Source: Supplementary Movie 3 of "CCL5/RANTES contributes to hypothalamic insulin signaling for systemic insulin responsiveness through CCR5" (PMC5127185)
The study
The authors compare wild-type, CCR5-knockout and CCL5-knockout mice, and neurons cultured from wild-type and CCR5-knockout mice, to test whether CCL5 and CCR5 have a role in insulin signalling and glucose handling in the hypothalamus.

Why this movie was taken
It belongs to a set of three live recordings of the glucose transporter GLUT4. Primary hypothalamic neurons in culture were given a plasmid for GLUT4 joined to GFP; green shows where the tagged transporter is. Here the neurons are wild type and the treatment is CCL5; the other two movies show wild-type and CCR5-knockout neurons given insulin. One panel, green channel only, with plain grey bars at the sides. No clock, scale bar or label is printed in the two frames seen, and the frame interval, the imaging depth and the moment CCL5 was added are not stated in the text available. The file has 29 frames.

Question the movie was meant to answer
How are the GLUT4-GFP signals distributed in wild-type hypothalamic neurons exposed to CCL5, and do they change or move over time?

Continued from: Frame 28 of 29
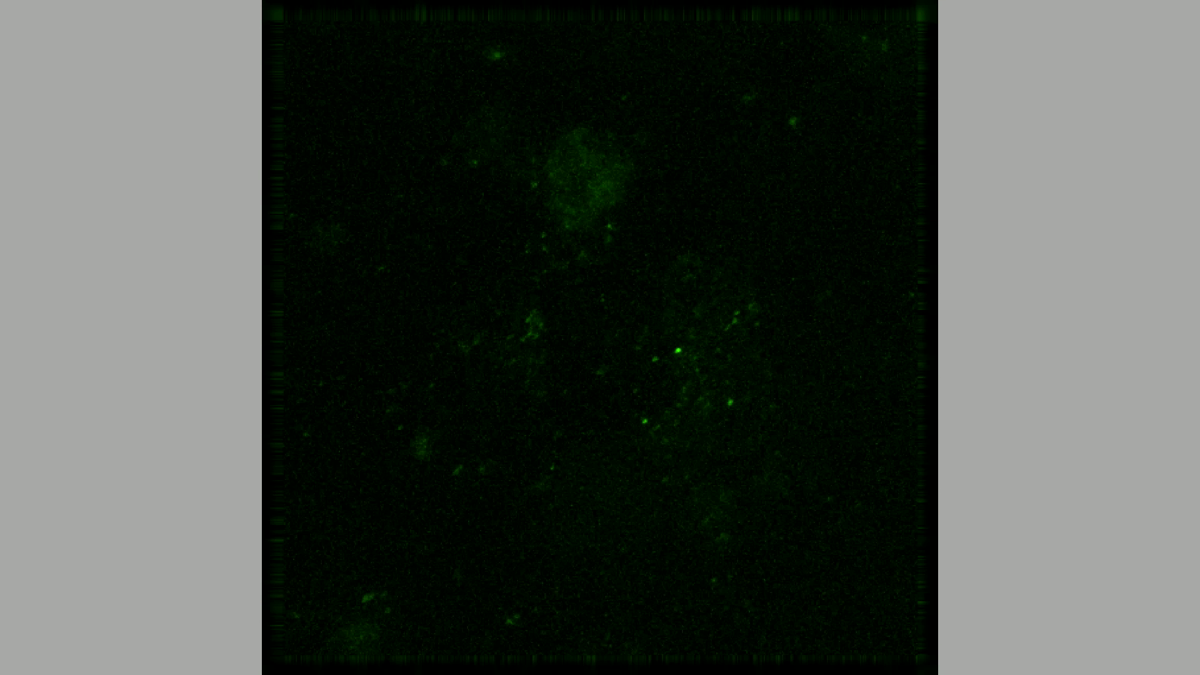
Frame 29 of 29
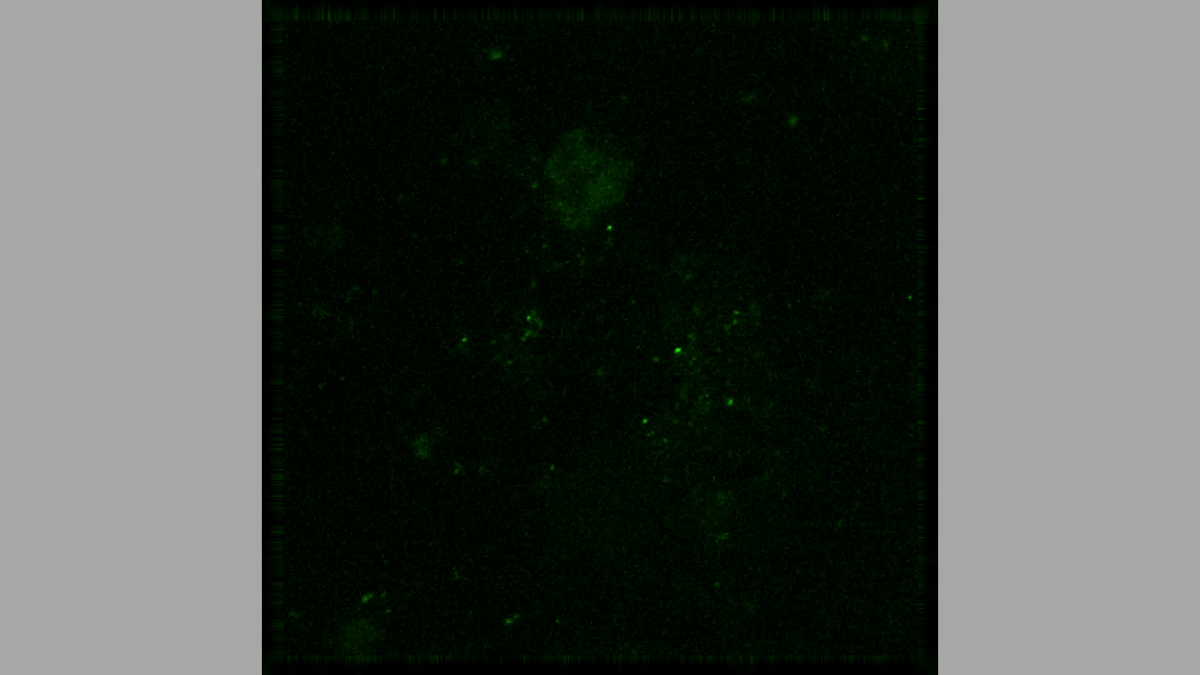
The neurons end the movie with GLUT4 still in internal compartments, and the last step reshuffles which ones are visible. In the left cell, one punctum in the compact clump and another beside it sharpen almost in place, as does one just below the rounded body, while that punctum's neighbours and the right-hand mass's upper right group fade. Vesicles moving a short way vertically, or merging into endosomes, could do this, but one step is no more than flicker or a focus change. The spots I described emerging below the rounded body mostly did not last.

The bright upper punctum, the right-side punctum and the lower-left spot hold their places in the right-hand mass, probably as tethered endosomes or lysosomes. Across the movie, visible puncta decline overall, but no surface outline replaces them. This neither demonstrates nor excludes CCL5-driven insertion; that would need an untreated control and a surface-GLUT4 measurement.

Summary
GLUT4 imports glucose only at the cell surface. In fat and muscle, insulin signalling releases stored GLUT4 vesicles to fuse there, and endocytosis retrieves the transporter. The study asks whether CCL5, presumably through CCR5, engages similar traffic in neurons.

At frame 1 the neurons hold GLUT4-GFP in many puncta, crowded into two masses and strung along neurites. The signal in the masses halves by frame 5, is down to 15–20% by frame 12 and to about 5% or less by the end, a steady, roughly exponential loss that neurites share in proportion. A few compartments, probably endosomes or lysosomes, stay nearly in place, while the left cell's compact clump creeps away from the right-hand mass by about a third of the rounded body's width (frames 5–29) and opens into an arc. One punctum dims at frames 20–21, stays weak through frame 25, then sharpens in place to about half its former peak by frame 28, which favours vertical movement or focus change over emptying by fusion. A smooth rounded body, present from the start but fuller from frame 9, hardly fades. At frame 29 sparse internal puncta remain and no surface outline has formed. Bleaching probably explains most of the fading, and the haze away from the cells falls with it, but uniform bleaching alone cannot explain the selective loss and partial recovery. Real times are unknown because the frame interval is not given.

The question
The movie answers this partly. GLUT4-GFP distribution is clear: it is mostly punctate, in the two masses and along neurites (frame 1), ending as a few scattered puncta (frame 29). It also changes: visible puncta decline throughout (frames 1, 5, 12, 24). Movement is slow and short-range: the clump creeps, and a punctum below the rounded body shifts between frames 13 and 14 while its neighbours stay put. No carrier can be followed over a long distance, whereas one of the two companion insulin recordings shows a bright punctum travelling steadily along a neurite toward the cell.

Whether CCL5 causes any of this is not answered. The addition time is unknown, no untreated movie is available, and no surface signal replaces lost puncta. Both insulin recordings also fade, to about 60% and 75% of their starting signal, so fading by itself is not specific to CCL5; unknown exposures and intervals prevent comparing rates. Translocation is neither demonstrated nor excluded.

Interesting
First, the neurites empty of visible GLUT4 puncta before the central masses do (frames 1–12), yet their total signal falls by much the same fraction. The simplest reading is that dimmer neurite vesicles drop below detection sooner; selective mobilisation or inward transport would need a larger fractional loss. Confidence in a biological cause is low. Rapid three-dimensional imaging with a membrane marker, with and without CCL5, would test it.

Second, a few GLUT4 compartments outlast their neighbours (frames 12–29), some almost in place and the left cell's clump while creeping and opening into an arc. They may be tethered recycling endosomes, lysosomes degrading overexpressed transporter or, for the arc, Golgi. Confidence is moderate that they are long-lived, low on identity. Co-labelling transferrin receptor, LAMP1, a Golgi marker and endogenous GLUT4 would distinguish these.

Third, the rounded body stays smooth, rimless and nearly constant while puncta fade (frames 12–29). It may be a soma with GLUT4 in ER or unresolved vesicles, or an autofluorescent dying cell. A pale patch and some specks away from the labelled cells resist fading in the same way, which favours light that is not GFP. Confidence is high that it differs, low to moderate on why. Spectral imaging, ER and viability markers, and untransfected cultures would test this.

